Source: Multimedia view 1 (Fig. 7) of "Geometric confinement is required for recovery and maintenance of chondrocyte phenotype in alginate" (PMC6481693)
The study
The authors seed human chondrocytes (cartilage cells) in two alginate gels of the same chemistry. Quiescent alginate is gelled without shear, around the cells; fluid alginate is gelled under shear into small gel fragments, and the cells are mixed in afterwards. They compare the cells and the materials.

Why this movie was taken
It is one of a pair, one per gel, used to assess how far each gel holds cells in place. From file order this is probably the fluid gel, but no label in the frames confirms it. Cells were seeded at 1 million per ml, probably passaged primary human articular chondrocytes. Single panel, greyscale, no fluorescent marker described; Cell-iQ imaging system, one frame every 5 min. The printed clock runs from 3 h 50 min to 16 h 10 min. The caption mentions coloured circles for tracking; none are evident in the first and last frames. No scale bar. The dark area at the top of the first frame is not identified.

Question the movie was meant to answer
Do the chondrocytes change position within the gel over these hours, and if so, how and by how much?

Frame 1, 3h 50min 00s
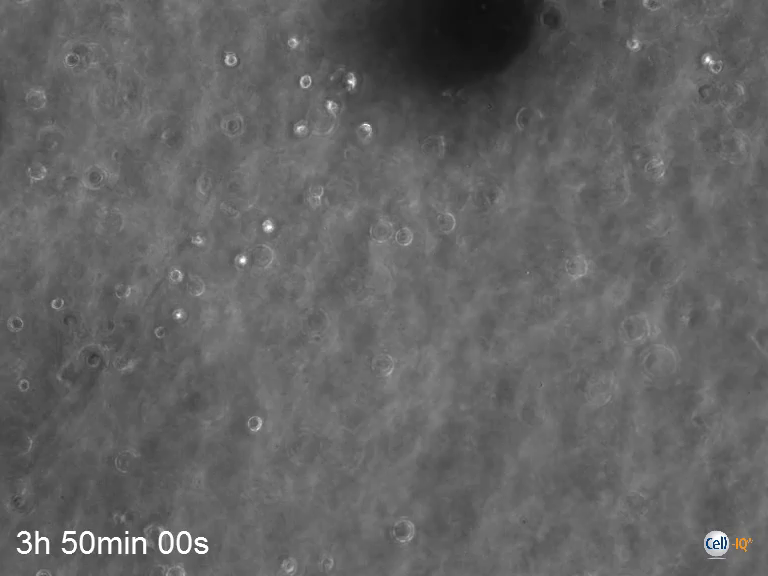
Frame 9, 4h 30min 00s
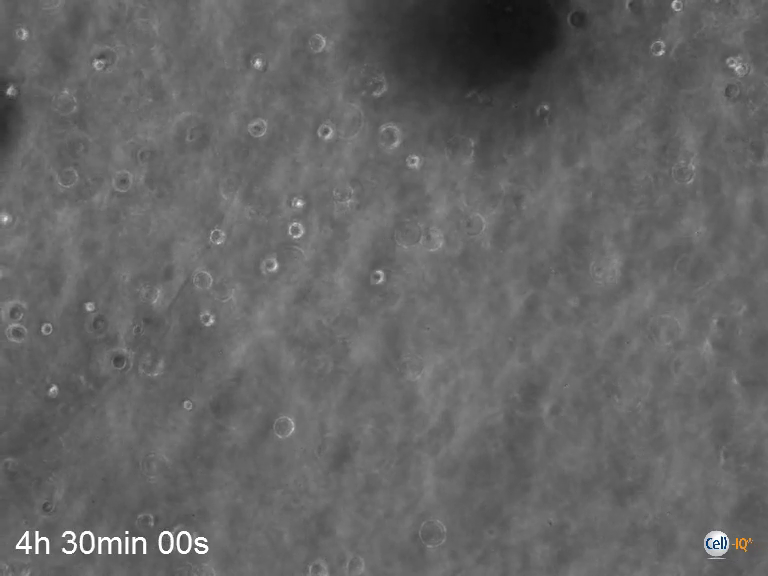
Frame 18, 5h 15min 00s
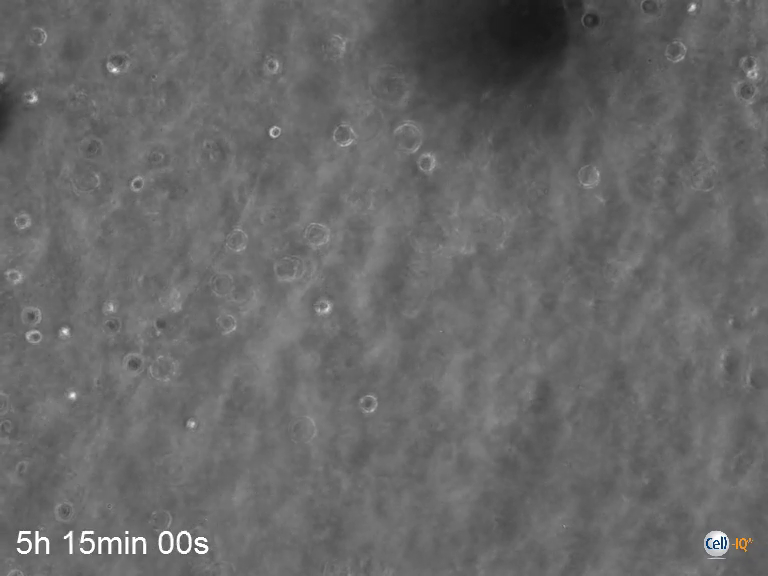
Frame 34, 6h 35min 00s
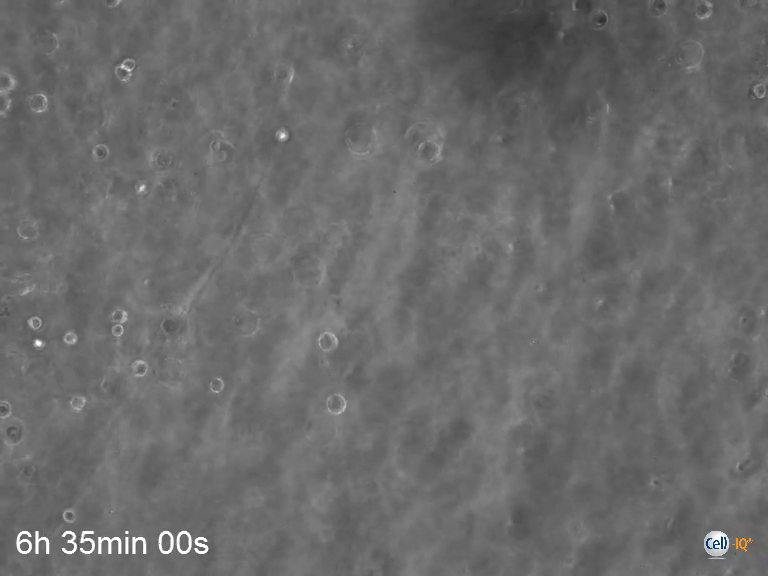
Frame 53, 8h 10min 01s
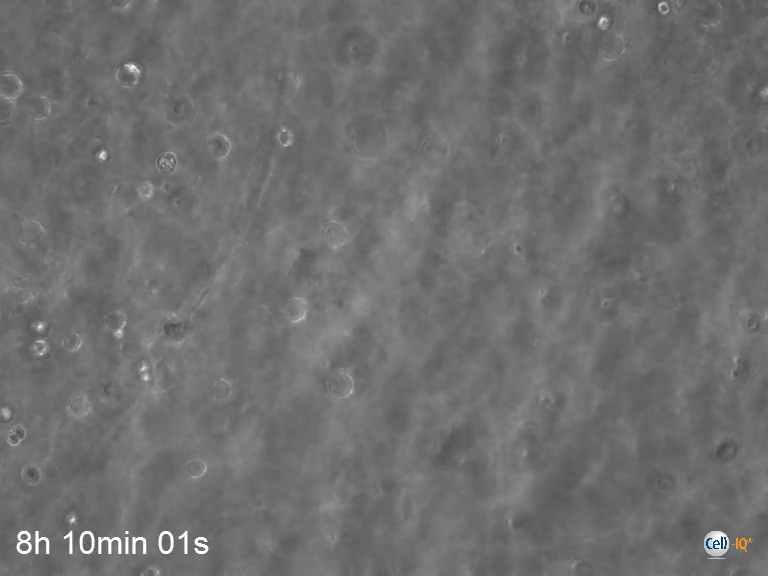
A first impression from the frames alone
Two distant released cells turn back in the same short window, about 5h10 to 5h35. Seen: the first cell moves roughly three of its diameters away from the dark body by 5h10, holds at 5h15, has turned by 5h35, and then passes its start until about 7h00. The small distant cell also reverses between 5h15 and 5h35. Neighbours keep their smaller shared drift, so a stage step does not explain it. Inference: near-synchronous reversal in separate pockets suggests a field-wide change in pressure or stress, or elastic recoil of a matrix that had been strained and was then unloaded. Steady settling or independent crawling would not predict the synchrony. The notes recorded the reversals but not their shared timing.

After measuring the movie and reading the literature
Released cells drift out, stop, then drift back
In one well of a loose gel, two cells far apart slid outwards, paused and were sliding back by the same five-minute frame, but two other cells changed course 30 to 45 minutes later, so a shared trigger is neither shown nor excluded.

What cannot be tested comes first. This is one well of fluid gel, with no beads, no depth record and no log of temperature, medium or stage. The paths are seen; every cause is inferred.

Most chondrocytes keep their places relative to their neighbours, but a handful break loose early and run down the image. The first reader noticed that two of them, far apart, turn back in the same short window. Both do (2 of 2). After background drift is removed, the cell right of the dark body goes out about 90 px and rests at frames 16-19. The small cell at lower left rests at frames 14-19. Both are measurably on their way back at frame 20, 5h25, about 470 px apart. The first passes its first visible position by about 6h45; the second recovers about half its path. No position jump occurs. A brightness step after frame 17 is one of a regular series in both movies.

The shared timing does not settle the cause. Of six hand-picked running cells, four come back: at frames 20, 20, 21 and 29. A fifth leaves sideways at 26 and a sixth stops without returning while tracked. The two named cells also stop about three frames apart. By chance, a pair within one frame is common: 24% for three cells, 63% for five. Yet five course changes within nine frames would be rarer, 2.5% or 13% depending on the window. These figures were computed after looking and point in different directions.

Elastic recoil is unlikely for the first cell, which overshoots, while its tracked neighbours shift under 2 px. Passive movement fits better: changing flow in liquid gaps (about 42%) or settling along crooked gaps (about 28%). Ring size cannot separate them, because fixed cells change size in both directions.

Two changes fall near the turn. The dark bodies fade, the left one by frame 25 and the top one by 45, and fixed cells slide sideways relative to the background texture. The first cell's return follows the top body's loss, using a partly faulty track, but the other two tested do not. This is only a lead.

The quiescent gel is a weak control: 1 of 87 tracks reverse there against 3 of 52 here, and typical excursions are equal. The paper already reports lateral and downward movement and suggests flow through pores. Its Figure 7a shows a small return for two other cells without comment. What remains new is the reversal of four followed cells and its timing, a modest addition to a known behaviour.

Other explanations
1. Independent settling through crooked gaps, the turn being seen in projection (28%). For: the paper reports cells moving downwards; M4 turns late and M3 goes sideways; M2's ring radius grows from 2 to about 10 px. Against or blunt: 12 fixed cells change radius by a median of +3 px but with mixed signs (-8 to +10), on a coarse size scale, so depth cannot be separated. M1's long return over its outward path fits less naturally.
2. One field-wide pressure or stress change, the first reader's idea (15%). For: M1 and M2 are back at frame 20, C31 at 21; all five course changes fall within nine frames (2.5% or 13% by chance). Fixed cells start sliding left relative to the background texture in frames 13-19 (-0.28 px/frame, 24 tracks), peak at 25-31 (-0.58) and stop by about 50. The y drift stalls in this well and turns negative in the other from frame 18-19, by 0.1-0.4 px/frame. Against: M4 and M3; unequal arrests; an unlabelled track that turned at frame 26; pair coincidence is common by chance. C31 is slow and its turn is the least certain.
3. Elastic recoil of strained matrix (6%). Against: M1 goes beyond its first visible position; tracked neighbours of M1 shift under 2 px, and those of M2 move about 9 px down while M2 moves up. They do slide 16 px sideways, so the matrix is not still.
4. Active crawling (5%). Cells stay round; early fast runs suit transport. Not excluded.
5. Stage, focus or identity artefact (4%). Smooth drift, continuous kymographs; M1 at frames 31-36 is the weak point.

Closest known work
Nearest, opened: PMC6481693 (source), the same movie. Same: passive lateral movement and proposed flow through pores. Left as new: that 4 of 6 cells followed come back, with their times. PMC8875193 (opened, keyword passages only): particle settling in elastic polymer solutions; the passages concern drag, no reversal. PMC11602023 (opened, keyword passages only): sheared gellan granular gel as a yield-stress medium; no cell reversal in the passages. PMC12516477 (agarose fluid gels) and PMC10670461 (fluid and bubble flow detaching cells): seen as search abstracts only, not opened; related material or mechanism, different phenomenon.

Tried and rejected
A first energy-based detector picked up background texture. The first ring follower had an index fault (corrected). It, its second version and the ridge follower stuck on background for M1 away from its turn, so M1's early and late positions come from every-frame crops and the kymograph. The brightness step after frame 17 was set aside because it recurs in both movies. The track-based census counts track pieces, not cells, and its three main-movie reversers were not all matched to named cells. Literature searches found no report of synchronous cell reversal in a fluid gel; abstracts only, so absence is weak evidence.

